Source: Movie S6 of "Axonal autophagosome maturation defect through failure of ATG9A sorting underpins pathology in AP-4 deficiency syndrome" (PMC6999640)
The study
The authors compare wild-type mice with mice lacking Ap4e1, a subunit of the adaptor protein complex AP-4, as a model of the neurological disorder AP-4 deficiency syndrome. They examine brain anatomy, sorting of the autophagy protein ATG9A, autophagy, and the shape of cultured neurons.

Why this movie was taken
It is one of a set of crops of growing axons used to compare genotypes. The label "WT II" suggests the second wild-type example. Cultured mouse hippocampal neurons (about 6 days in vitro) were transfected with GFP, which fills the cell and shows its outline. It is a single panel in greyscale with inverted contrast, so darker means more GFP signal. Images were taken every 5 min in 6 h recordings; this excerpt has 10 frames, with a printed clock from 0 to 45 min. No scale bar is visible in the frames shown. The direction of the cell body and the growth cone are not labelled.

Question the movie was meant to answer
Does the local thickness of a growing wild-type axon change over time, and if so, where and for how long?

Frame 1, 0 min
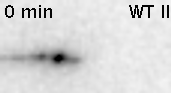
A wild-type hippocampal neuron is extending an axon, and the piece in view is probably its growing end. The process ends within the field with empty substrate ahead of it, and the shaft presumably leads back to a cell body out of view. In growing axons generally, microtubules support the shaft and carry membrane, organelles and autophagosome precursors, while actin in the growth cone probes forward and adhesion turns that into advance. AP-4 normally exports ATG9A from the trans-Golgi network so that it can reach the axon and support autophagosome formation there. This neuron keeps AP-4, so it shows how much axon calibre varies when that route is intact. Cytosolic GFP reports local volume, not ATG9A or autophagosomes.

At the start, the axon is already uneven in calibre. A thin, faint shaft leads to a slight thickening, then to a compact, strongly GFP-filled swelling just behind a short, faint leading tip. The swelling holds far more cytoplasm than the shaft. It could be the body of a compact growth cone or a varicosity left close behind it, perhaps filled with organelles or membrane. Whether it travels with the tip, stays put or empties into the shaft should separate these options.

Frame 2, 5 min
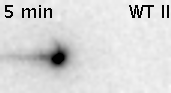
The axon's end has pulled in its leading process and gathered cytoplasm into one rounded bulb, so for these 5 min it retracts rather than advances. The faint tip ahead of the swelling is gone, while the swelling has clearly enlarged almost in place. The separate thickening just behind it is no longer distinct, and the shaft now tapers into the bulb. The shaft farther back has lost about a third of its GFP signal, so it is thinner too. Cytoplasm from both sides probably contributed, although some could have left toward the cell body, and the saturated GFP signal in the bulb prevents a volume balance.

A thin spike now projects sideways from the bulb, probably an actin-based filopodium, which suggests that the end is still exploring. This favours a compact growth cone over a varicosity left behind the tip. In growth cones generally, weakened adhesion lets actomyosin contraction and retrograde actin flow withdraw the leading edge within minutes, and such collapse is often a reversible pause. Even with AP-4 intact, then, calibre changes within 5 min both at the axon's end and along the shaft behind it.

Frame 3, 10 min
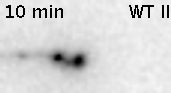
The axon's end has resumed its advance, so the retraction was a brief pause. Part of the bulb's cytoplasm has moved forward about one and a half bulb widths as a new leading swelling, while a smaller one stays at the old site. A thinner bridge joins them, and the shaft behind has lost its taper, so the bulb's contents probably supplied much of the new length.

The leading swelling is probably the growth cone, pulled forward by renewed adhesion and actin traction, with microtubules following. The rear one may be held by organelles or a lingering adhesion. The bulb at 5 min therefore probably combined growth cone and varicosity, rather than being a growth cone alone. The sideways spike is gone and the bridge bends slightly away from its side, so that spike did not set the new course.

A faint thickening has also appeared farther back along the shaft, perhaps a small packet of cytoplasm or organelles, of unknown direction.

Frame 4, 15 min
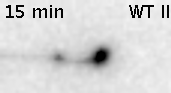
The axon keeps extending, and the varicosity left behind at 10 min has lost about half of the GFP signal at its site. The growth cone has moved forward by well over one bulb width, at about its previous pace or slightly faster, and it has grown. Meanwhile the rear swelling has shrunk in place to a small, dimmer remnant, and the bridge has stretched into a longer, thinner shaft. The older shaft has thinned as well: its GFP signal is now only about a third of that at 0 min, and the faint packet farther back has gone, whether by moving or by dispersing.

The rear swelling therefore does not travel with the tip, and it is emptying while the shaft behind it also thins. Its contents, and some of the shaft's, probably flowed or were transported into the growth cone, though some may have gone back toward the cell body. The remnant may mark a lingering adhesion or a few retained organelles.

The cone has steered back toward the line of the older shaft, so the bend was a brief detour. With AP-4 intact, a marked swelling can shrink substantially within 5 min.

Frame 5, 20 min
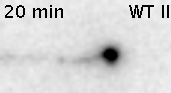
The growth cone is still advancing but has slowed, covering only about half to two-thirds of its own width in these 5 min, against well over one before. It has rounded up from an oblique oval without clearly changing in size, and no leading process is resolved. Traction at its front may be weakening, as before the pause at 5 min, although fine filopodia could be too faint to see.

The varicosity left behind at 10 min is now almost completely cleared, so this local thickening lasted roughly 10 min. Its last trace has shifted slightly sideways into line with the newer shaft, softening the kink there. That fits a lingering adhesion letting go under tension, which weakens the idea that organelles alone held the site. Just behind the trace, the GFP signal of the shaft drops to about half its level farther back, so the site's emptying has also left a short, very thin stretch.

The new shaft stays thin, with only a faint, diffuse widening behind the cone, perhaps cytoplasm still catching up. In this wild-type axon, most of the visible cytoplasm now travels with the tip.

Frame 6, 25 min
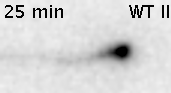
The growth cone keeps advancing, by roughly two-thirds to three-quarters of its width, so the rounding at 20 min did not lead to a stall. That weakens my suggestion that its traction was failing.

The cone has changed from a rounded bulb to a teardrop with a broad front and a rear that tapers into the shaft. Its densest GFP-filled region is slightly smaller, while the neck just behind it is thicker, so some cytoplasm is probably trailing as the front moves on. Forward traction against a neck still being narrowed would give this shape; in growth cones generally, myosin II supplies the compressive force that bundles microtubules in the neck (PMC7563147). Fresh supply along the shaft could also fill the neck.

The last distinct trace at the old varicosity site has faded into a faint, diffuse shaft, and no separate swelling has replaced it. The very thin stretch just behind it has partly filled in, so the shaft there is becoming more even. The cone now veers gently to the other side of the older shaft's line, so the axon is still adjusting its course. Thickening in this wild-type axon remains concentrated at the tip.

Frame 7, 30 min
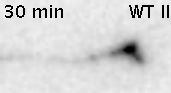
The growth cone has opened from a compact teardrop into a triangle and put out a leading process, so it is now exploring as well as advancing. Its dense body moves only about half a width, but the new process carries the front nearly a full width of the earlier bulb. It angles back toward the older shaft's line, against the cone's recent veer. A blunter corner on the opposite side of the front gives the cone two unequal edges, perhaps competing for adhesion. The process is probably built by actin polymerisation; its clear GFP signal shows that cytoplasm has entered it, but not whether microtubules have.

The GFP-dense core has shrunk, consistent with cytoplasm spreading into the process, although flattening of the cone would also lower its signal. Behind it, the neck has narrowed and become slightly beaded, and a small, faint thickening lies farther back, where the teardrop's tail lay at 25 min. This may be cytoplasm or an organelle left behind, a much weaker version of the varicosity at 10 min.

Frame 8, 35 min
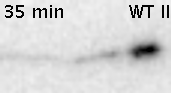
The growth cone has surged forward without following the leading process seen at 30 min. That process has gone, leaving only a blunt lobe at the cone's rear, near where its base was. The GFP-dense core has moved about one earlier cone width, nearly straight ahead between the two former edges. The cone is now elongated with a tapered front, so the process was probably a failed probe: its adhesion may have weakened, letting its cytoplasm be drawn back as traction won elsewhere.

Most cytoplasm has moved with the cone, and the stretch directly behind it has gone from a thick neck to a thin shaft. This stretch looks almost empty only because it lies between the cone and the thickening behind it: once the cone's blur is allowed for, its GFP signal is about that of the older shaft, so the axon is continuous. Farther back, a faint thickening remains where the beaded neck lay, so a little cytoplasm or an organelle was again left behind. The small packet seen earlier behind the neck is no longer distinct, while a new faint thickening lies about one cone width behind its old site. It may have moved rearward or dispersed; 5 min sampling cannot tell. This wild-type axon thus turns a thick neck into ordinary thin shaft within 5 min.

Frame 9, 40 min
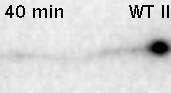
The growth cone is still advancing at about the same pace: the rear of its dense body moves forward by roughly its own breadth, and the front by nearly as much. Over the same interval the elongated cone of 35 min becomes a compact oval, mainly by broadening rather than by its rear catching up. The blunt rear lobe has been absorbed, consistent with rear adhesions releasing and actomyosin contraction gathering the cytoplasm. The GFP signal is now larger in its saturated core, probably because a rounded cone is thicker, though supply along the shaft could add to it. The cone reaches the crop's edge, so a leading process could be hidden.

The shaft behind it is a thin, continuous thread with only a tiny speck near the cone. The thickening left farther back has become fainter and more diffuse, so what the cone left behind is spreading out rather than persisting as a swelling. A faint thickening also appears well back along the older shaft, close to where a packet was seen at 10 min. It may be passing cargo or a site where material tends to pause, but its origin is unclear. In this wild-type axon, the shaft behind the cone evens out within 5 min.

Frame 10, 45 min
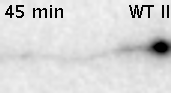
The growth cone has nearly stopped advancing: its rear moves up by only about a tenth of its width, and its front shows no clear gain, though the crop's edge could hide a leading process. Its GFP-dense core is slightly smaller, while the shaft behind has thickened into a tapering neck. Cytoplasm may be spilling back from the compact cone or arriving along the shaft. The thickening seen farther back at 40 min has left its old site, and a similar one now lies about a cone width closer to the tip. This suggests forward transport toward the cone, but 5 min sampling cannot exclude dispersal and refilling. The faint packet on the older shaft is slightly farther forward, too small a shift to establish transport.

Over 45 min, this wild-type axon changes calibre repeatedly at and just behind its growth cone, and its older shaft, after thinning strongly in the first 15 min, stays thin. Its clearest varicosity cleared in roughly 10 min, so the advancing cone left no lasting swelling behind it.

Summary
This wild-type hippocampal axon, with AP-4 intact, grows by moving a compact, cytoplasm-rich growth cone and drawing out a thin shaft behind it. Its end first withdrew its leading process and gathered into one bulb (0–5 min). By 10 min it had advanced again, leaving a varicosity where the original swelling lay. That varicosity shrank in place by 15 min and was almost gone by 20 min, while the cone enlarged and moved on. Over the first 15 min the older shaft also lost about two-thirds of its GFP signal, then stayed thin. The cone then advanced as a teardrop (25 min), put out a leading process (30 min), abandoned it and surged ahead (35 min). It moved on at a similar pace while rounding into an oval by 40 min, and visible advance nearly stopped by 45 min as the neck thickened. Actin traction, adhesion turnover, actomyosin contraction and microtubule-based supply, known from other growth cones, probably drive these changes. GFP shows only where cytoplasm goes, not these molecules, ATG9A or autophagosomes.

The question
Yes for this axon: its local thickness changes within 5 min, mostly at and just behind the growth cone. The clearest varicosity was distinct at 10 min, about half emptied at 15 min and nearly cleared at 20 min, although its site was already swollen at 0 and 5 min. The older shaft thinned strongly from 0 to 15 min, and later showed only faint thickenings. Very thin stretches were brief, such as the one behind the emptied varicosity at 20 min, which partly filled by 25 min.

The companion crops suggest what this is meant to show. The other wild-type axon also left a swelling behind its cone that cleared within 5 min of 20 min. Both axons lacking AP-4 instead left a swelling that stayed in place, without clear shrinkage, to the end of their 45 min crops. Swellings were also reported along cultured hippocampal axons lacking this AP-4 subunit (PMC5940238).

The movie answers the question partly. Change and location are clear, but durations are limited by 5 min sampling, and saturation, blur and the missing scale bar prevent measuring calibre. Two chosen crops per genotype cannot establish what is typical.

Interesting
1. The varicosity at 10 min formed where the swelling sat at 0 min, then cleared without travelling. An adhesion or stalled organelles may briefly hold cytoplasm there. I am confident of the site, but not the cause. Imaging paxillin, mitochondria and ATG9A vesicles alongside GFP would test this, especially against the lasting swellings without AP-4.

2. The axon followed neither the side spike at 5 min nor the process at 30 min. Such probes may fail without stable adhesion or microtubule entry. Their loss is clear, but two cases are few. Faster imaging of F-actin and EB3 comets, with adhesion perturbed, would help.

3. The older shaft thinned while the end swelled and then surged ahead (0–15 min). Its cytoplasm may have been drawn forward into the cone, or squeezed by actomyosin, which narrows hippocampal axons in other work (PMC7105375). I am fairly sure of the signal loss, which was too large and early for bleaching and came without broadening of the shaft's image. I am unsure where the cytoplasm went. Photoactivated GFP in the shaft, with and without myosin II inhibition, would show this.

